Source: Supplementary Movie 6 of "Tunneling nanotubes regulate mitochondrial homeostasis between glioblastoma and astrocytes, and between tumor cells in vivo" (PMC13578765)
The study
The authors film live cultures of human glioblastoma cells, alone or with mouse astrocytes, and tumors in living mice, to study tunneling nanotubes (TNTs: thin membranous bridges between cells) and the mitochondria in them.

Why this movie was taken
It is part of the work on whether the cytoskeletal make-up of a TNT matters for mitochondria. U251 human glioblastoma cells in 2D culture co-express mito-dsRED (mitochondria, red), LifeAct-BFP2 (actin filaments, blue) and GFP-tubulin (microtubules, green); transmitted light (grey) shows cell shape. Spinning-disk confocal imaging. Left: overview, with a small white circle on the tracked mitochondrion in the first frame. Top right: magnified view of the TNT, with a larger white circle on the mitochondrion in the first frame; scale bar 5 µm. The lower right is black in the first and last frames. Frames are 2 min apart; the clock (apparently h:min) runs from 00:00 to 00:26, although the legend says 24 min.

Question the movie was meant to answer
Which cytoskeletal markers are visible in the connection, and what happens over time to the mitochondrion inside it and to the connection itself?

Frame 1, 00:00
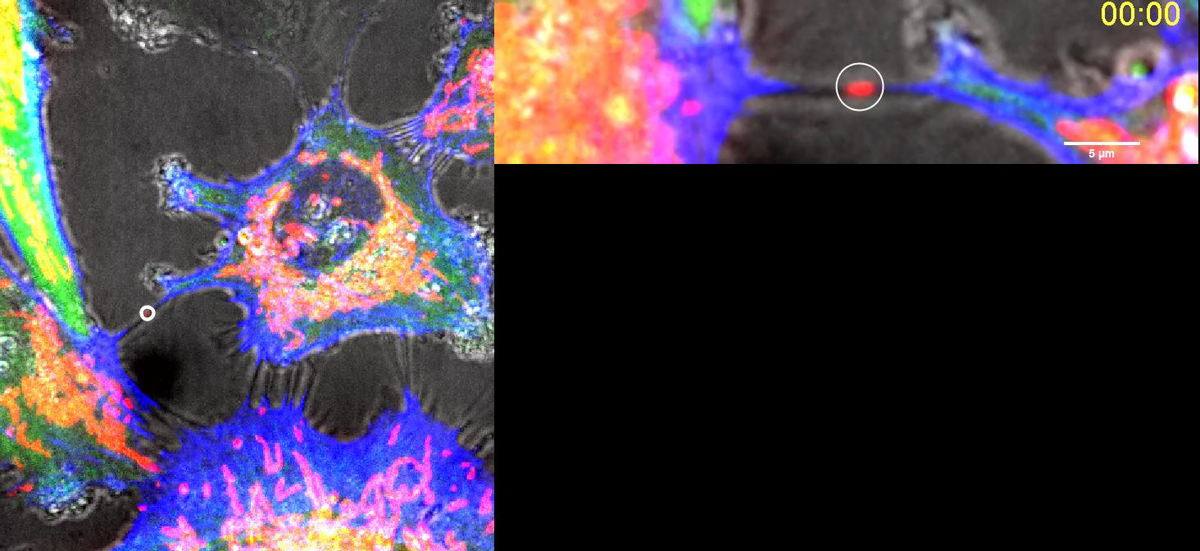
These glioblastoma cells are joined by thin membrane bridges, and the experiment asks whether a bridge's cytoskeleton determines what a mitochondrion can do inside it. In cell bodies, kinesin and dynein carry mitochondria over long distances on microtubules, while actin and myosins mostly support short movements and anchoring. TNTs are classically actin-based, and in other cells the thicker ones also contain microtubules, so a bridge with actin alone may offer a different track or none.

Here a TNT spans roughly 12 µm between the actin-rich edge of one cell and a tapering protrusion of its neighbour. A single mitochondrion, under 2 µm long, already sits within the thin span, cut off from the dense mitochondrial networks around the nuclei. LifeAct marks both roots of the bridge and fades along the middle. GFP-tubulin enters the neighbour's broad protrusion but is not detectable in the thin segment, although a few microtubules could fall below detection. The bridge therefore looks actin-based at its ends, with its centre unresolved.

The cells are well spread, and many fine fibres, probably retraction fibres or filopodia, link other edges without visible mitochondria. One frame cannot reveal which cell supplied the mitochondrion, or whether it is moving or stalled.

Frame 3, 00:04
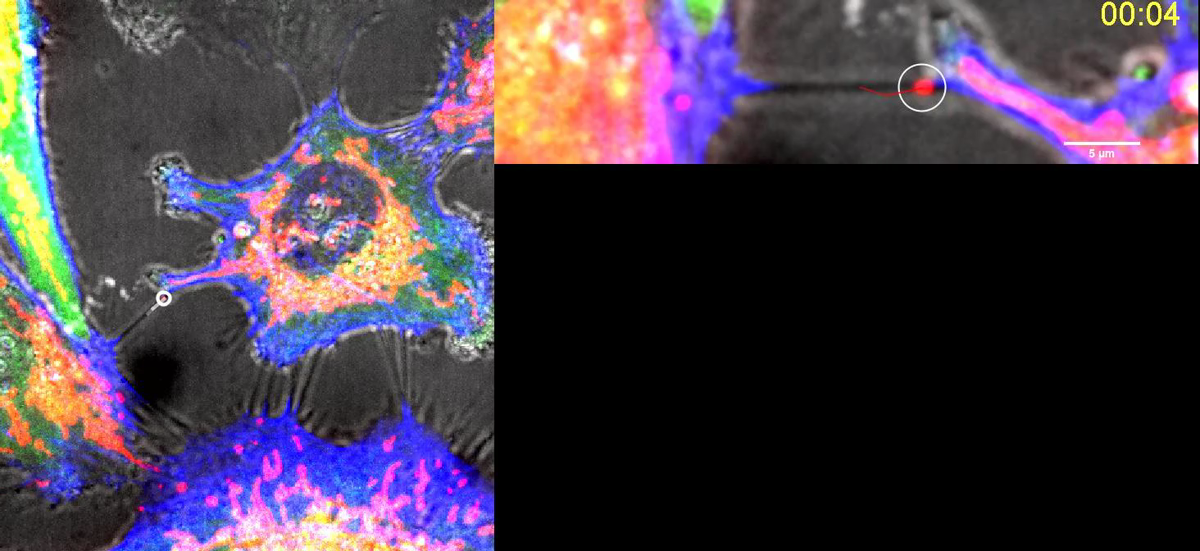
The mitochondrion is moving: it advances about 4 µm along the TNT toward the neighbour's tapering protrusion, staying on the same heading in both 2-min steps, and now sits at its mouth. The far root meanwhile draws back by about 1 µm, the opposite way, so the organelle travels relative to both ends of the bridge and is not carried by a bridge sliding as a whole. Its mean speed, about 1 µm/min, is well below typical motor runs, though 2-min sampling would hide fast runs between pauses.

GFP-tubulin remains undetectable in the thin span, and LifeAct has drawn back on both sides, leaving the middle without clear marker signal. Myosin on sparse actin, a few unseen microtubules, or membrane flow pulled by the neighbour are all possible.

Meanwhile the neighbour pushes an elongated mitochondrion about 7 µm outward from its perinuclear network into the protrusion, probably along the microtubules seen there earlier, and so faster than the organelle in the bridge. It approaches the tracked organelle from the opposite side, but a gap remains and no fusion is visible.

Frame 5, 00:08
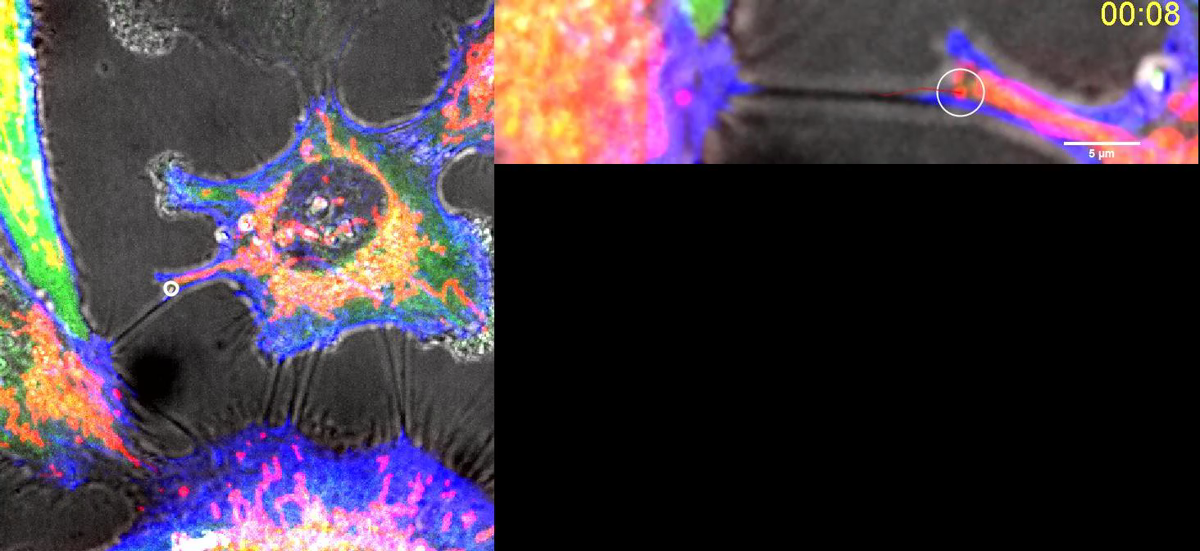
The mitochondrion completes its crossing of the thin span and slows as it enters the neighbour's LifeAct-positive bridge root. It covers about 2 µm in the first 2 min, much as before, then only a few tenths of a micrometre in the next. The bridge stays continuous and straight behind it, so the cargo arrived without the link collapsing.

GFP-tubulin is still not detectable in the span, so directed transport here does not need a visible microtubule track. LifeAct now lies beside the mitochondrion at the root, where denser actin could tether it or crowd its path. A narrow entrance, or a handover to the neighbour's own tracks, could also cause the pause.

The neighbour's elongated mitochondrion stops advancing. The two organelles' outlines touch at 00:06, but by 00:08 its tip sits farther back and a gap has reopened, so nothing shows lasting fusion. A second small mito-dsRED spot now lies beside the tracked one, toward the side tip, perhaps a piece left by the neighbour's mitochondrion, so which spot crossed the bridge is already slightly uncertain. Entry deeper into the cell has not yet occurred.

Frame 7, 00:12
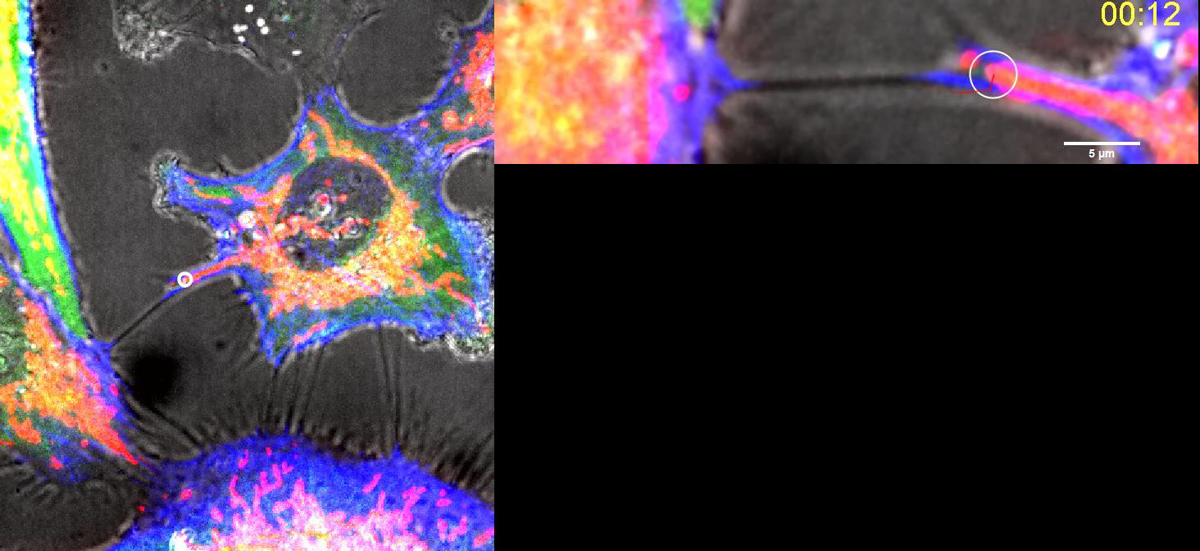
The tracked mitochondrion has apparently been taken into the neighbour's protrusion, joining its mitochondrial population. Most of the advance, roughly 2 µm, falls in the first 2 min. By 00:10 it can no longer be told apart from the end of the neighbour's elongated mitochondrion, and the later, mostly sideways shift partly follows the protrusion itself. Fusion through mitofusins and OPA1 would explain the merged outline, but so would simple overlap; with one shared mito-dsRED label, matrix mixing cannot be tested. A separate mitochondrial spot now sits in the shrinking side tip, so a swap of identity is also possible.

The bridge remains continuous behind it, and LifeAct forms a longer taper from the neighbour's side into the span. Faint GFP-tubulin may reach the mouth, but none is detectable in the thin segment, which fits a handover from an actin-based bridge to the cell's own microtubules. The protrusion's outer tip retracts toward the cell body, so pulling may contribute to the late movement.

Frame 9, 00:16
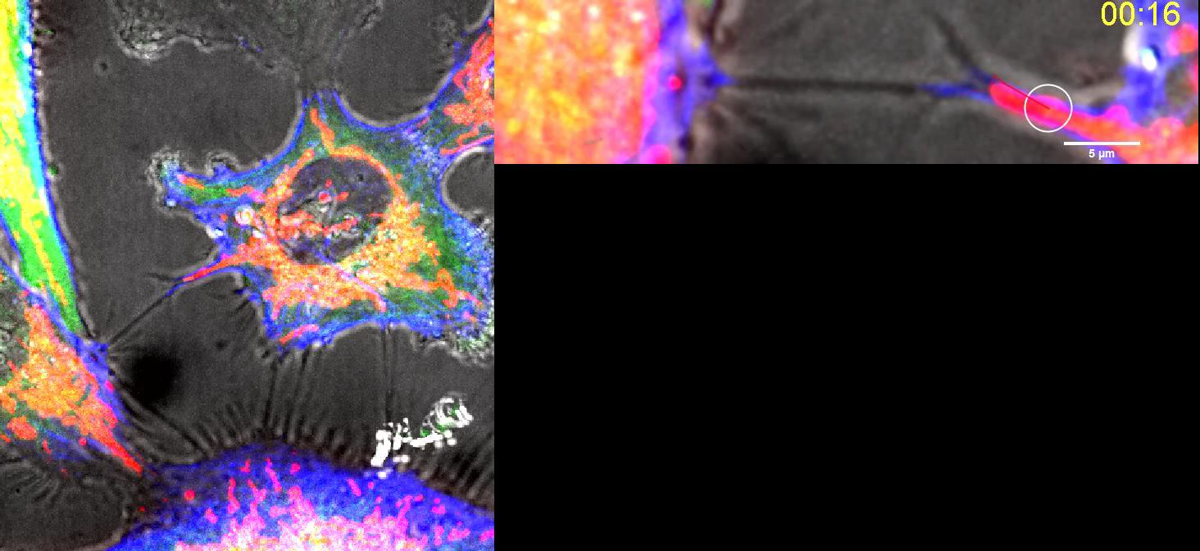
The neighbour now appears to draw the delivered mitochondrion deeper into its protrusion, although its identity is less certain. The authors' track moves less than 1 µm in the first 2 min, then about 3.5 µm toward the cell body in the next. Yet a blunt mitochondrial end still fills the protrusion tip, and no separate outline marks the tracked organelle. It may have slid past another mitochondrion or been carried within a joined one, but overlap or a swap of identity explains this equally well. The spot in the side tip is gone by 00:14 and could be what now occupies the mouth.

GFP-tubulin fades from the outer few micrometres of the protrusion while remaining clear nearer the cell body. Microtubules may be withdrawing as the protrusion narrows, or only thinning below detection. The track ends about where tubulin signal begins, so microtubule motors could have received the organelle there but have little visible track at the tip; tubulin also remains undetectable in the thin span. The side tip has thinned to a fine process, leaving a LifeAct-lined fork. The bridge persists, and a mitochondrion at the far, actin-rich root stays parked, so an open-looking bridge does not ensure entry.

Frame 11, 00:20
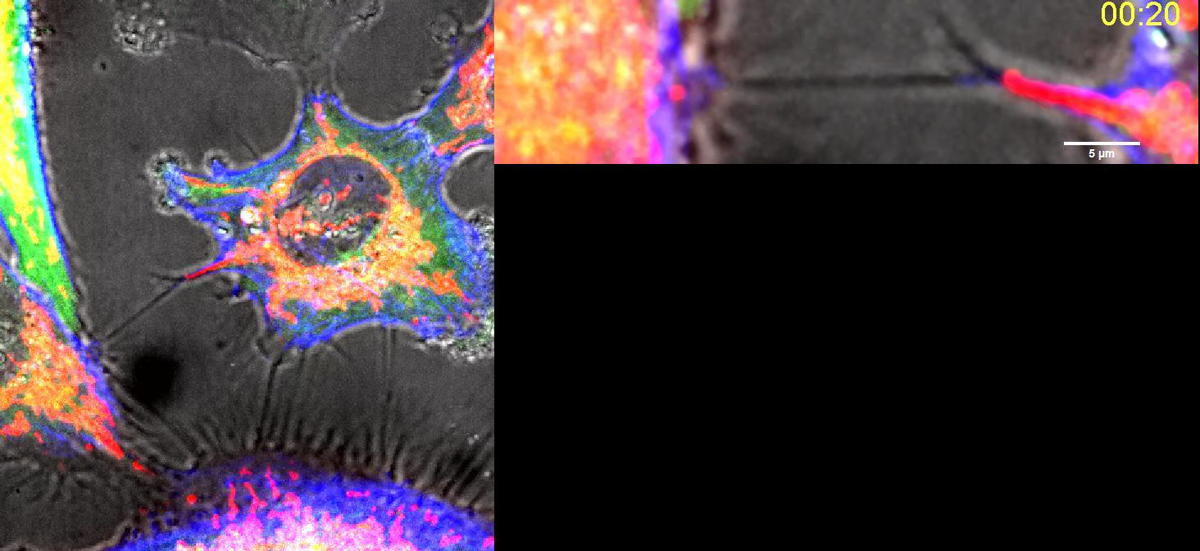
The neighbour now holds the delivered mitochondrial material in its protrusion, and none re-enters the thin span. The authors' marker ends at 00:16, so the original organelle's fate can no longer be followed. The mitochondrial end at the mouth withdraws about 2 µm by 00:18, then regains about 1 µm by 00:20. That small back-and-forth could reflect elastic recoil, a shift of the protrusion itself, or motors pulling on the rod's inner end. GFP-tubulin is no longer detectable around the outer 5 µm or so of the mitochondrial rod, so any microtubule track there is sparse. The mito-dsRED signal now forms a slimmer, unbroken rod running back to the cell's network, which fits stretching or joining, but end-to-end overlap would look the same.

LifeAct at the neighbour's root persists at 00:18 and is much fainter by 00:20. The far root dims too, so slight defocus may contribute alongside actin turnover. The bridge remains continuous although GFP-tubulin is still undetectable in it, and LifeAct in its middle remains unresolved: losing visible marker does not mean losing the connection. The mitochondrion at the far root stays parked.

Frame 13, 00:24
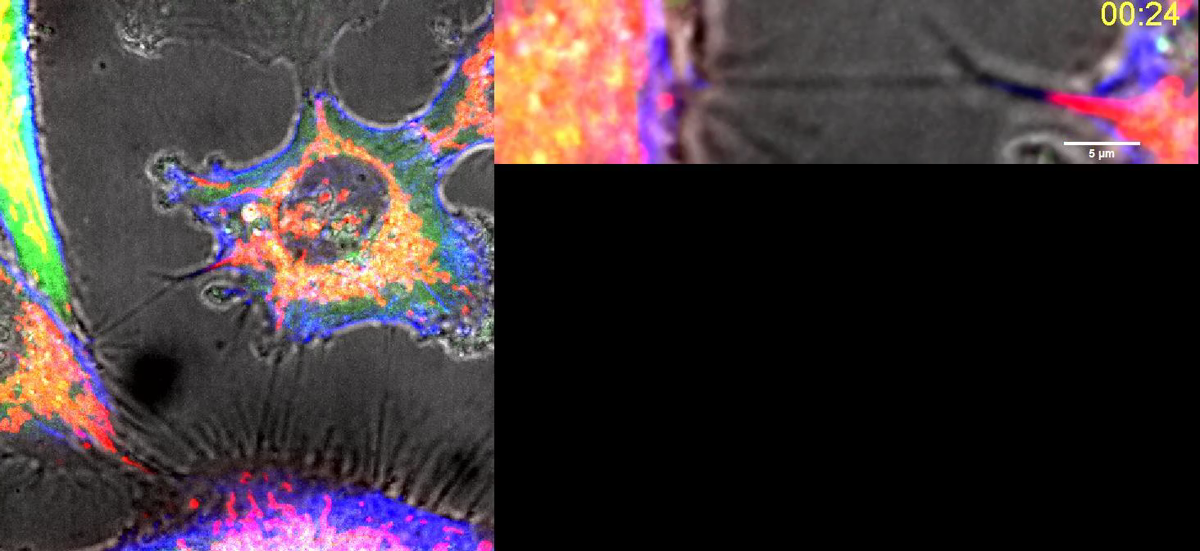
The neighbour keeps drawing mitochondrial material inward and leaves a thinner, mitochondria-free stalk at its end of the bridge. The mito-dsRED tip withdraws 2 to 2.5 µm by 00:22 and somewhat under 2 µm more by 00:24, so the small outward step at 00:20 was only transient. The fork does not retreat with it, so the organelles move relative to the membrane around them and retraction of the protrusion cannot be the whole explanation. Actomyosin contraction or tension from the mitochondrial network behind the tip could drive this. Dynein could also pull on the rod's inner end, but GFP-tubulin is detectable only toward the cell body, not along the outer rod.

LifeAct marks the vacated stalk, whereas GFP-tubulin is not detectable there. Rounded, bleb-like lobes swell from the neighbour's flank and its lower corner draws in, which suggests active cortical contraction.

The thin span can still be followed from the far cell almost to the fork but is fainter in transmitted light, from thinning or a focus change; its last micrometre or two before the fork is barely visible. Its middle still lacks clear marker signal, and the mitochondrion at the far root does not enter.

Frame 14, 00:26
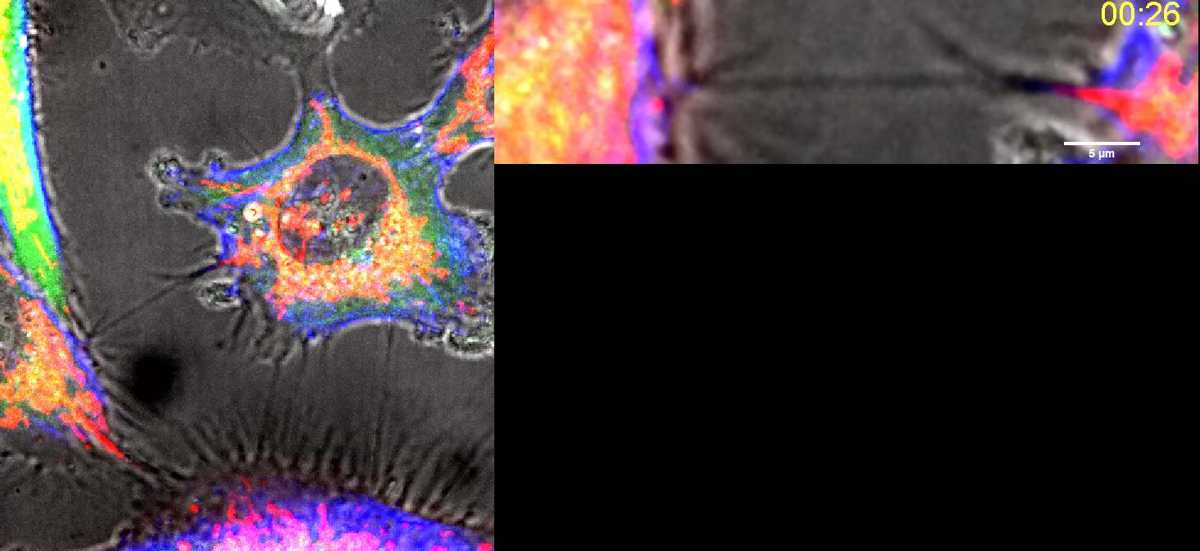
The neighbour now retracts its end of the bridge together with the mitochondria inside it. The fork moves about 2 µm toward the cell body, and the bright mitochondrial end moves by a similar amount, so the LifeAct-lined stalk keeps roughly its length. Unlike the previous interval, pulling on the whole protrusion can explain most of this step, probably through actomyosin contraction, as the flank below still blebs. The mitochondrial rod also shortens toward the network, leaving a faint mito-dsRED tail in the stalk: perhaps a thin trailing end, or defocus.

The far root slips back by less than 0.5 µm, so the span lengthens mainly at the neighbour's end without breaking, by stretching or by drawing in membrane. It is traceable to both cells but no clearer than before, while the stalk beside it stays sharply contrasted. Thinning under tension is therefore a good explanation for its faintness, although part of the span lifting out of focus is not excluded.

GFP-tubulin was never detectable in the thin span. LifeAct marked its ends, so the crossing needed no visible microtubule track, though sparse microtubules remain possible. The mitochondrion at the far root still has not entered.

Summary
Glioblastoma cells share organelles through thin membrane bridges, and this TNT carries one mitochondrion across to a neighbour. At 00:00 the mitochondrion sits alone in a span of about 12 µm. It advances steadily toward the neighbour, reaching the mouth of the neighbour's protrusion by 00:04, and slows in a LifeAct-positive root by 00:08. It covers about 6–7 µm in those 8 min while the far root draws back the other way. That mean speed, about 0.8 µm/min, is slower than typical motor runs on microtubules, but a mitochondrion in the authors' companion movie of a tubulin-containing TNT averages nearly the same, so speed alone does not identify the track.

The neighbour meanwhile extends an elongated mitochondrion outward. By 00:10–00:12 the two can no longer be told apart. The authors' track continues inward to 00:16, where it ends. From 00:18 mitochondrial material in the protrusion mostly withdraws toward the cell body, with a brief outward step at 00:20. At 00:26 the protrusion itself retracts. Actin-based transport, membrane flow or a few undetected microtubules could drive the crossing; contraction, and microtubule motors nearer the cell body, probably act inside the neighbour.

The bridge outlasts the transfer, and its marker-poor thin part lengthens to about 20 µm.

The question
Partly answered. LifeAct marks the bridge's ends (00:00–00:18), most clearly on the neighbour's side at 00:12–00:16, then fades at 00:20. GFP-tubulin is never detectable in the thin span. It is present in the neighbour's protrusion at 00:00 but fades from its outer part from about 00:14, while persisting nearer the cell body. The middle lacks clear marker signal, so the bridge is best called actin-positive at its ends, without detectable microtubules; sparse filaments could be missed.

The movie clearly shows one-way passage and entry at the neighbour's root (00:00–00:08). Incorporation is likely (00:10–00:16), but identity becomes uncertain, with a second spot beside the tracked one from 00:08. The connection stays traceable through 00:26, stretched and faint. The movie does not show what moves the mitochondrion, or whether actin is required.

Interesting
First, the neighbour sends an elongated mitochondrion about 7 µm toward the incoming one (00:00–00:04). Their outlines touch at 00:06, part at 00:08 and merge by 00:10. This could be capture and fusion, or chance overlap; confidence is low. Donor and recipient mitochondria in different colours, photoactivated matrix GFP and mitofusin loss would test it.

Second, the thin span lengthens without breaking while LifeAct fades, the neighbour retracts and blebs, and the far cell's margin also withdraws by about 3 µm or more. Lengthening is fairly certain. It suggests that membrane is supplied, that the tube thins under tension, or that former protrusion becomes tube, leaving a retraction-fibre-like link. Other cell edges also withdraw, so light stress is possible. Membrane dye, blebbistatin, lower light dose and correlative electron microscopy would help, the last also showing whether the bridge is open-ended.

Third, a mitochondrion at the far actin-rich root does not enter for 26 min, even as the cell edge draws back toward it. It may be tethered, or entry may be selective; confidence is moderate that it stays, low on why. Perturbing Miro1 or myosin XIX and counting entries across many bridges would test this.

